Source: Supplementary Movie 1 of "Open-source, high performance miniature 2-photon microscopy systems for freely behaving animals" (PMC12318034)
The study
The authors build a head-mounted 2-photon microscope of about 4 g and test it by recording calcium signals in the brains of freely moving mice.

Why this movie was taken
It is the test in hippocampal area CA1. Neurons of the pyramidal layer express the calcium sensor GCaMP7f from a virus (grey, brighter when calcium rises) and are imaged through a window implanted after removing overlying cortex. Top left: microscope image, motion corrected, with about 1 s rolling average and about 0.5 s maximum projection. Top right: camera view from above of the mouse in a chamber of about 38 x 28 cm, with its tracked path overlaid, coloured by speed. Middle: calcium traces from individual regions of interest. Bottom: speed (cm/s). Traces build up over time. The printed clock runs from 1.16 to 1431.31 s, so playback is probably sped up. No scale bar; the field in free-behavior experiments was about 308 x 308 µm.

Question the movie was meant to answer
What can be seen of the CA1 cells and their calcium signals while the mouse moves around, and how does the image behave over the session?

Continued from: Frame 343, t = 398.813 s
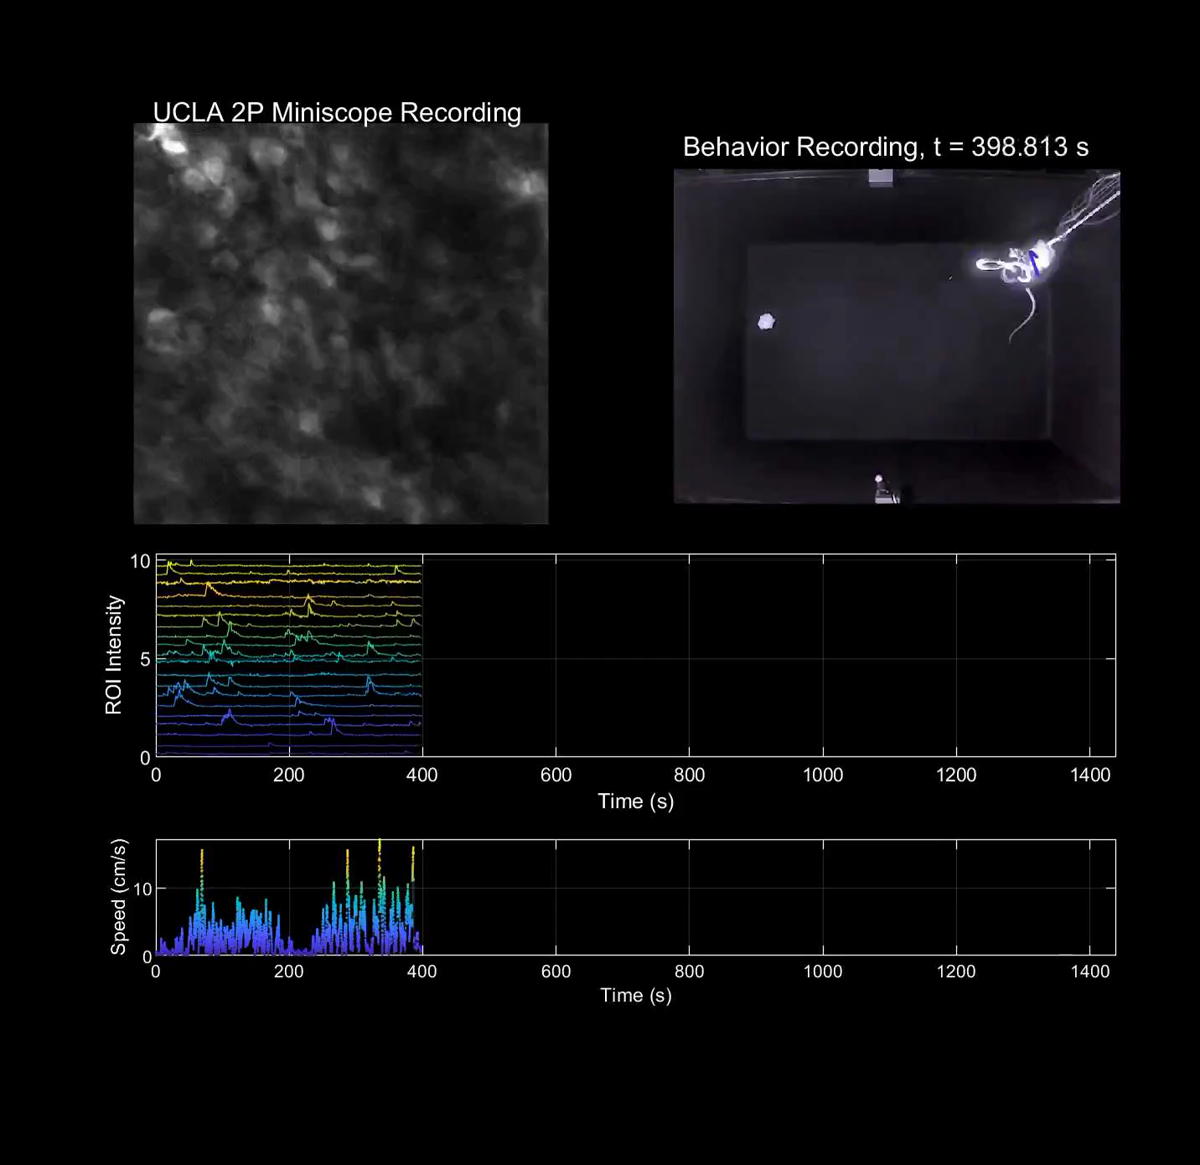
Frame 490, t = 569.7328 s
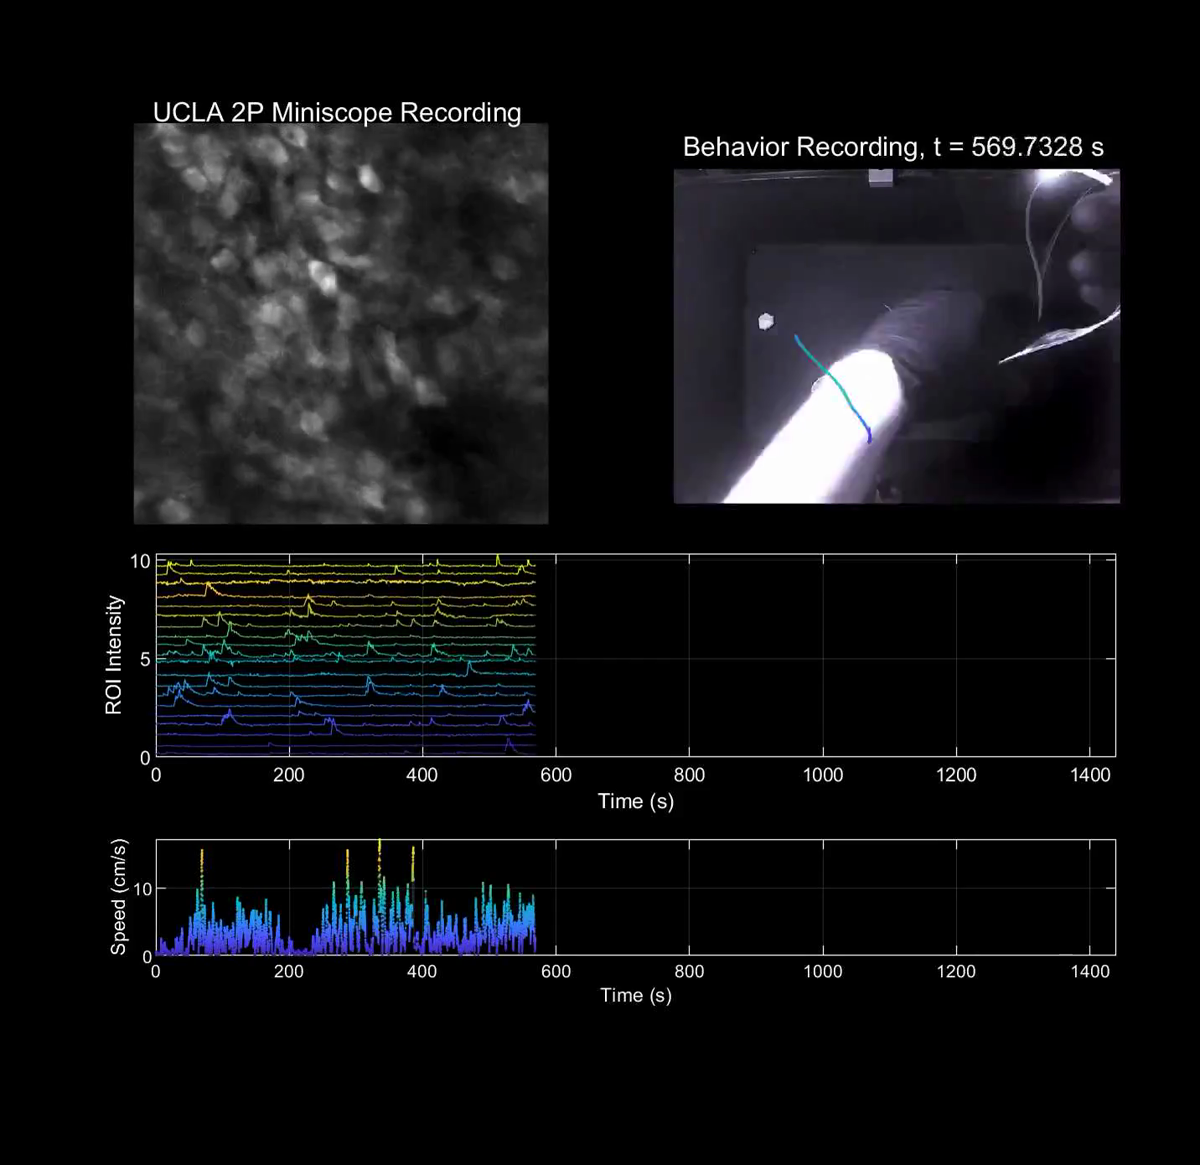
CA1 keeps activating small, changing groups of pyramidal cells, including some that had been nearly silent. Two neighbouring central somata flare at 416 s, and near 427 s, with the mouse at a chamber corner, several scattered somata glow sharply and several traces have just risen close together. Most neighbours stay much dimmer, so calcium probably did enter those cells. The corner cell flagged at 399 s has faded.

Later rises are more staggered. One near 470 s coincides with a spot lighting up at the edge of the darkened side. The lowest trace, almost flat until then, rises near 530 s as a corner-cluster soma glows strongly from about 524 to 541 s, and others follow between 549 and 560 s. Such late recruitment fits sparse firing in which a cell waits for its particular combination of inputs.

When the mouse returns to about the same corner near 514 s, a different set dominates, so this revisit does not show simple place coding. Heading and arousal may differ. One side of the layer is also darkest from about 450 to 495 s and recovers only partly, probably through focal tilt or a shadow, which could hide cells active earlier. By 570 s a central soma is bright, but an arm hides the mouse, so its trigger cannot be assigned.

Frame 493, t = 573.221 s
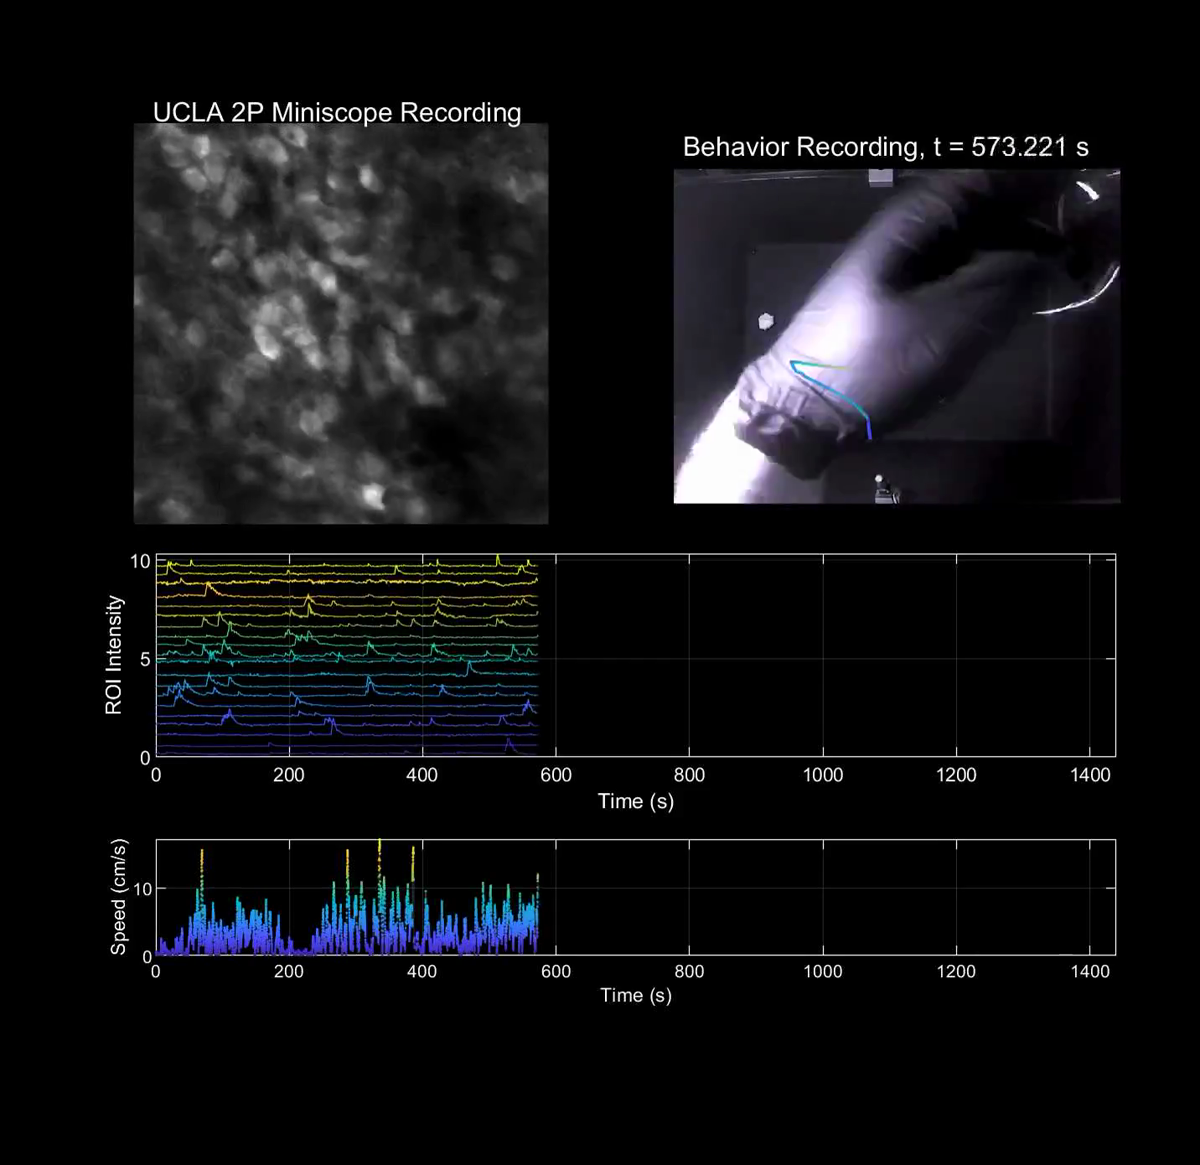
More CA1 pyramidal cells join within 3.5 s while the first one begins to clear. The central soma bright at 570 s keeps about three quarters of its calcium rise, so its firing has probably ended or slackened. Meanwhile two other somata brighten strongly from near baseline, one near the edge of the layer opposite the corner cluster and one beside the centre, and a neighbour of the latter brightens modestly. Steady cells elsewhere change little, so these are probably real calcium rises rather than a focus shift.

The gloved arm hides the mouse at both 570 and 573 s, so whether it moved cannot be seen. The path and the speed reading lie on the glove and are probably mistracked. Entering new place fields, arousal from the looming hand or a brief population burst during a pause could each contribute.

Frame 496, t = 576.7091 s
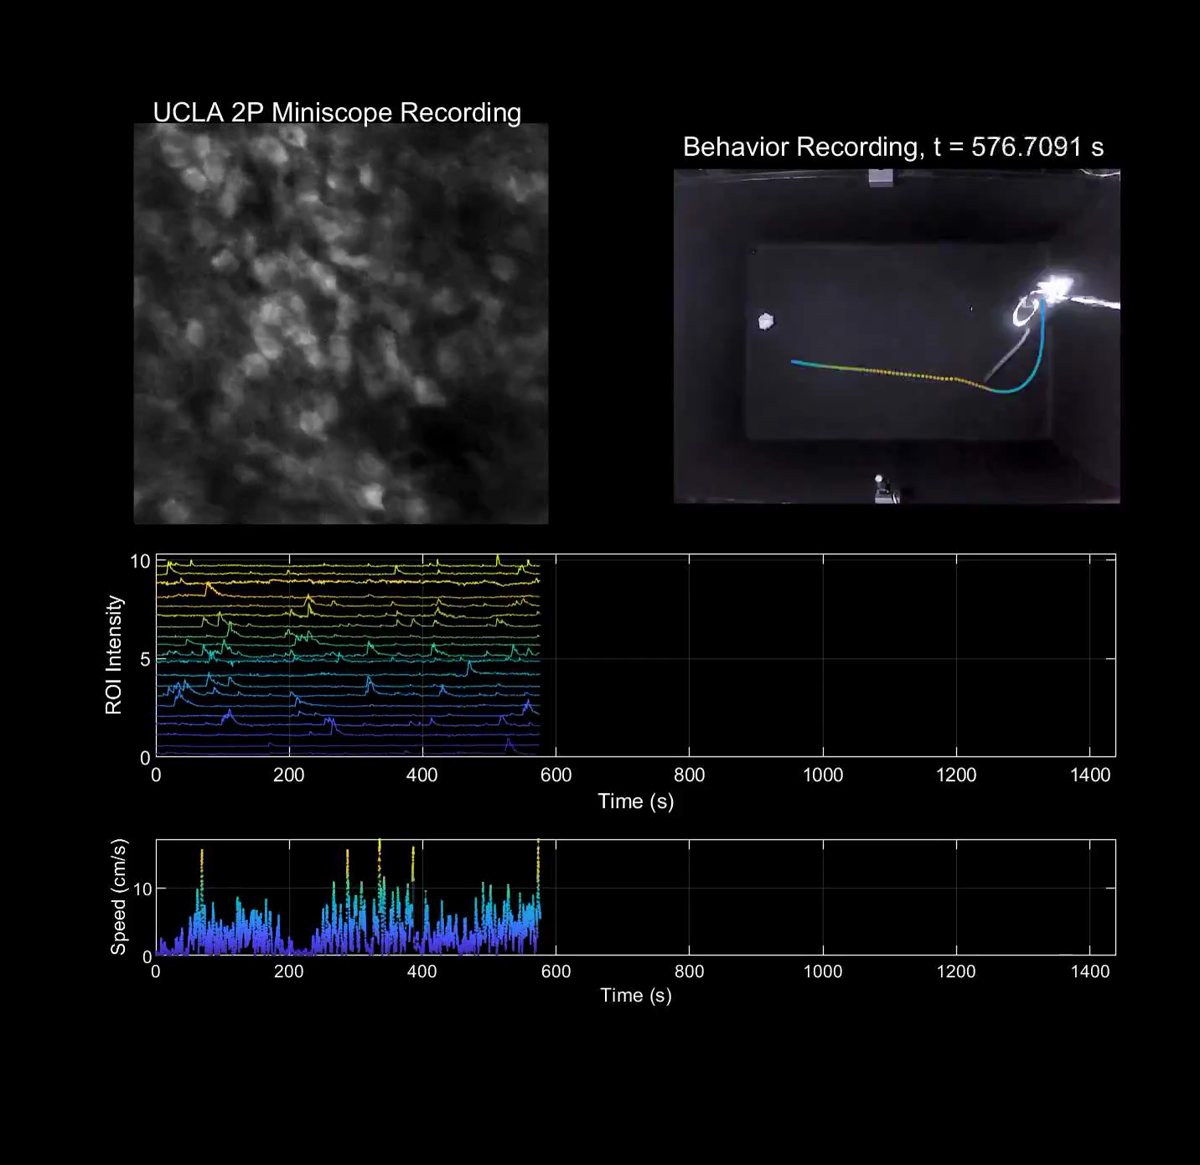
Calcium clears from the recently active CA1 cells as the hand leaves, and no new group takes over. The soma near the edge opposite the corner cluster and the one beside the centre each lose about 60% of their rise within 3.5 s, and the central soma bright at 570 s continues to fade. This is among the faster declines in the session, as expected if both cells fired only briefly. Steady neighbours lose only a few per cent and keep their positions, so the fall is mostly calcium leaving these cells. Withdrawal of the hand brings no layer-wide rise in calcium.

The mouse is now plainly visible near one end wall, but it was hidden during the preceding seconds, so movement into and out of a place field remains possible. The straight, fast path segment, and the speed peak above 15 cm/s, are probably the tracker jumping from glove to mouse, so they are poor evidence of running.

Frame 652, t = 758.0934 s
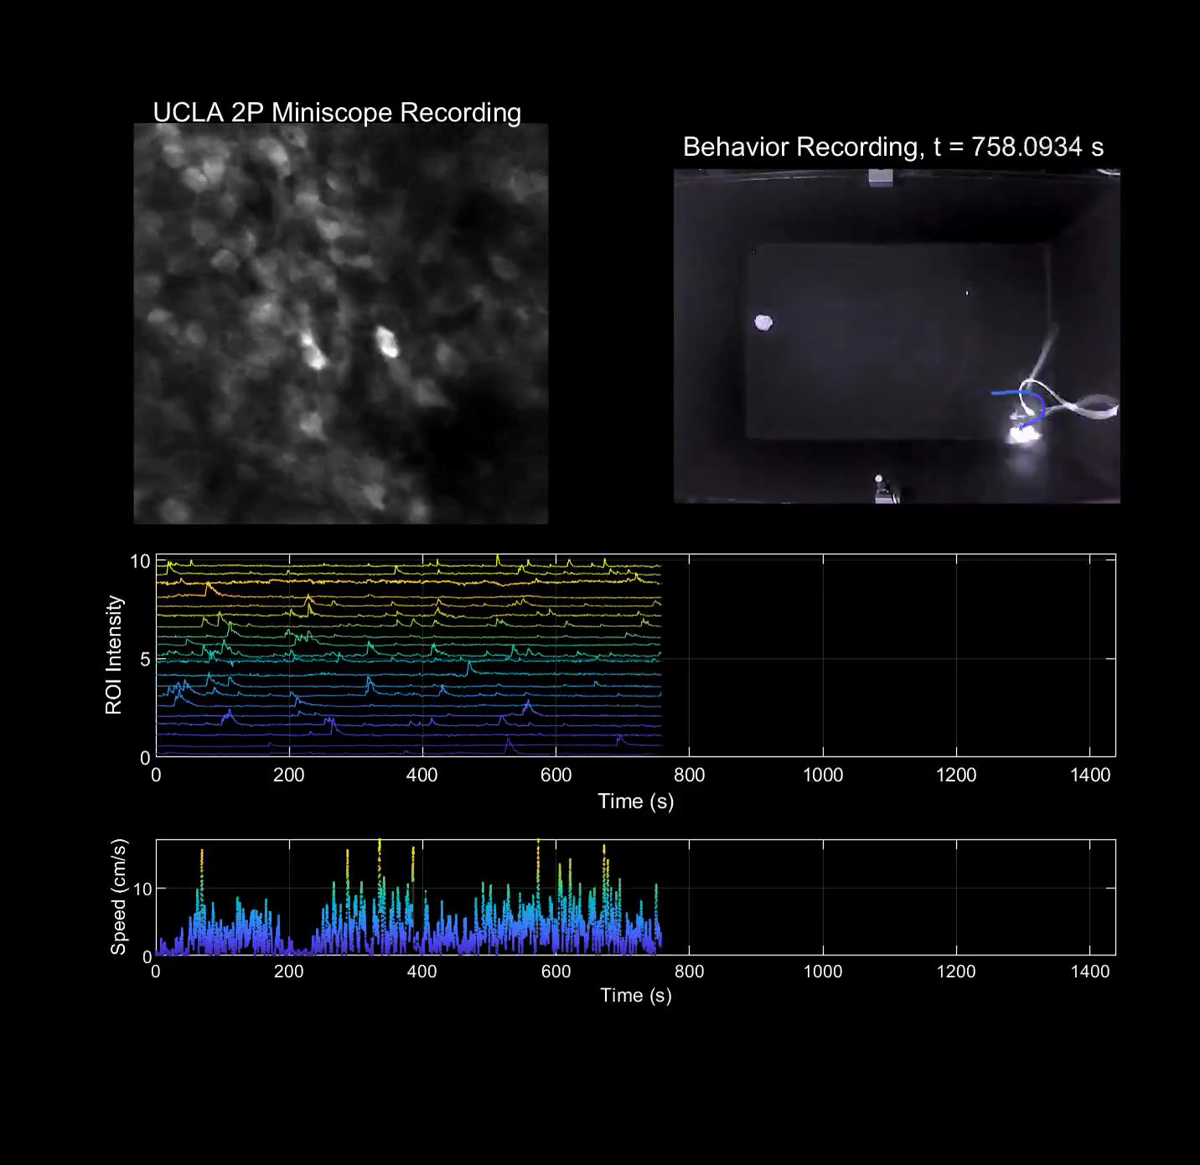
Sparse CA1 activity continues, with different pyramidal cells taking turns. A corner-cluster soma is fairly bright at 608 s, just after the mouse crosses the chamber, and a soma between the corner cluster and the centre flares near 643 s. From about 692 s a previously dim soma, near the same edge as the corner cluster, glows far above its sharp, steady neighbours, and the second-lowest trace rises with it, as expected from a strong burst and calcium entry. That trace had shown only a small rise near 170 s.

This flare begins as the mouse moves along one end wall and persists while it runs off along a long wall; by 727 s the soma is dim. That course could fit a place field near the end wall, but one pass cannot show it. The opposite-edge soma seen at 573 s brightens again near 723 s; the mouse was hidden the first time, so its position cannot be compared. At 748 s, with the mouse in another part of the chamber, a soma beside the centre flares strongly and fades within about 10 s. At 758 s two separated central somata flare while the mouse pauses in a corner, and two traces rise with them.

Much of the sheet has dimmed and blurred, probably partly from focal tilt, but these isolated flares favour real calcium entry.

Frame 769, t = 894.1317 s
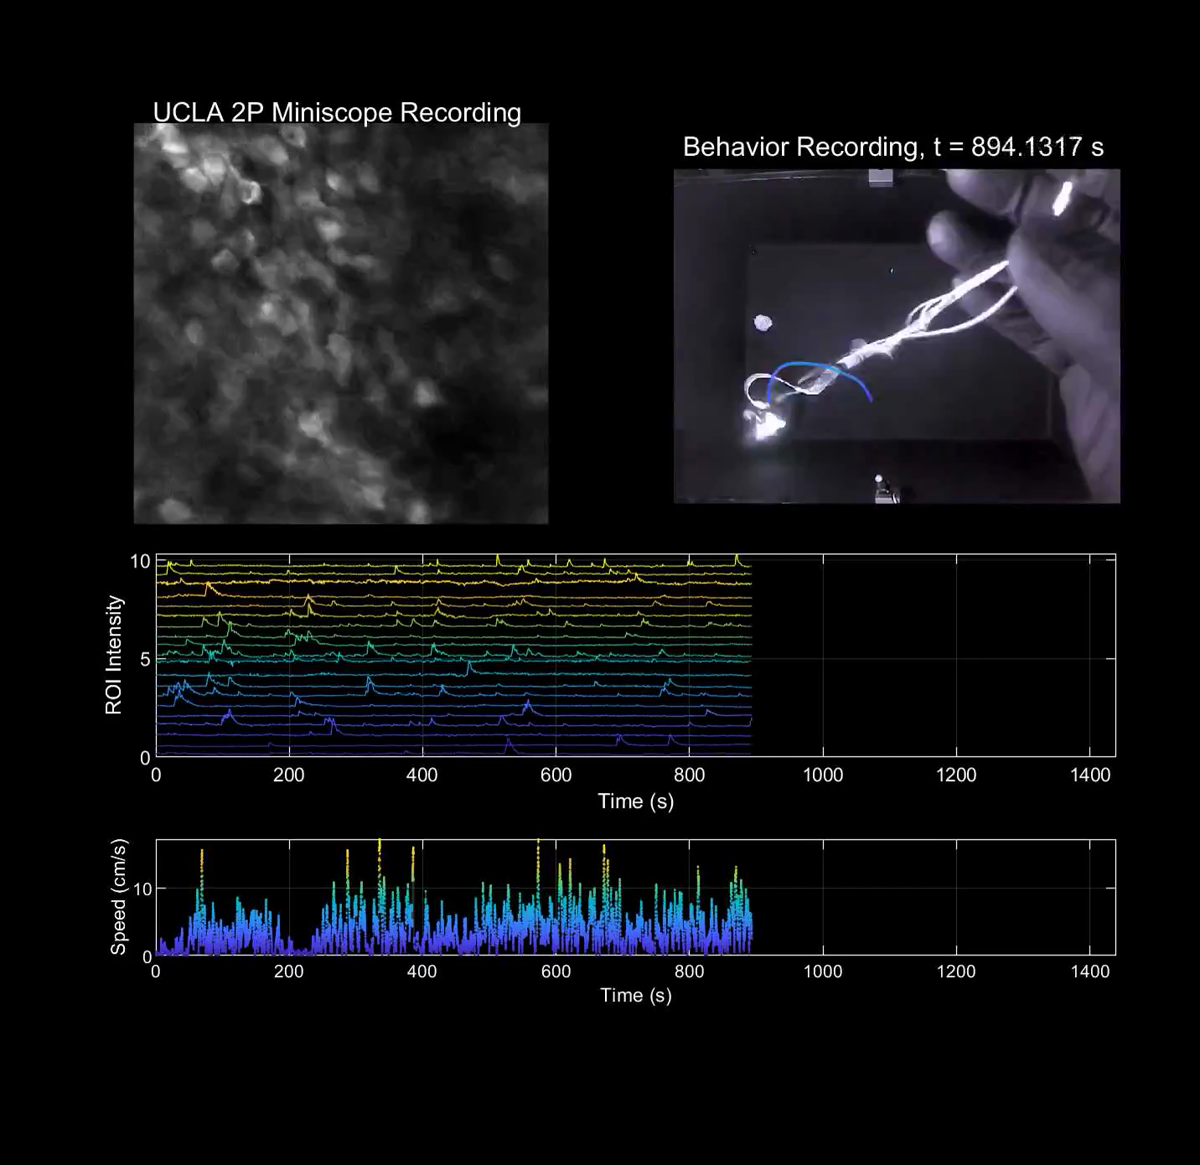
Different CA1 pyramidal cells keep firing in turn, and calcium in the two central somata clears once their episode ends: one is down by 769 s and the other, bright until 765 s, is mostly dim by 779 s. Meanwhile the soma that flared near 695 s flares again from about 769 s, and the second-lowest trace rises with it, so this cell can be reactivated. The first flare began on the same end of the chamber, along its end wall; this one begins as the mouse leaves that end and runs along a long wall. That hints at a path-related input but not at one fixed spot.

Scattered somata brighten at 828 s, although the mouse moves little mid-chamber. At 870 s one soma far from these stands out during a fast, believable run away from a corner, and the top trace rises with it. That soma is dim again by 876 to 894 s, with the mouse back near that corner. A hand holding the cable is also present at 803 and 849 s, when no soma dominates, so its presence alone does not drive these bursts.

At 894 s one soma shows a bright ring around a GCaMP-poor centre, probably the nucleus. It had just brightened about fourfold while its surroundings barely changed, so the ring reports calcium in that cell's cytoplasm more than any improvement in focus.

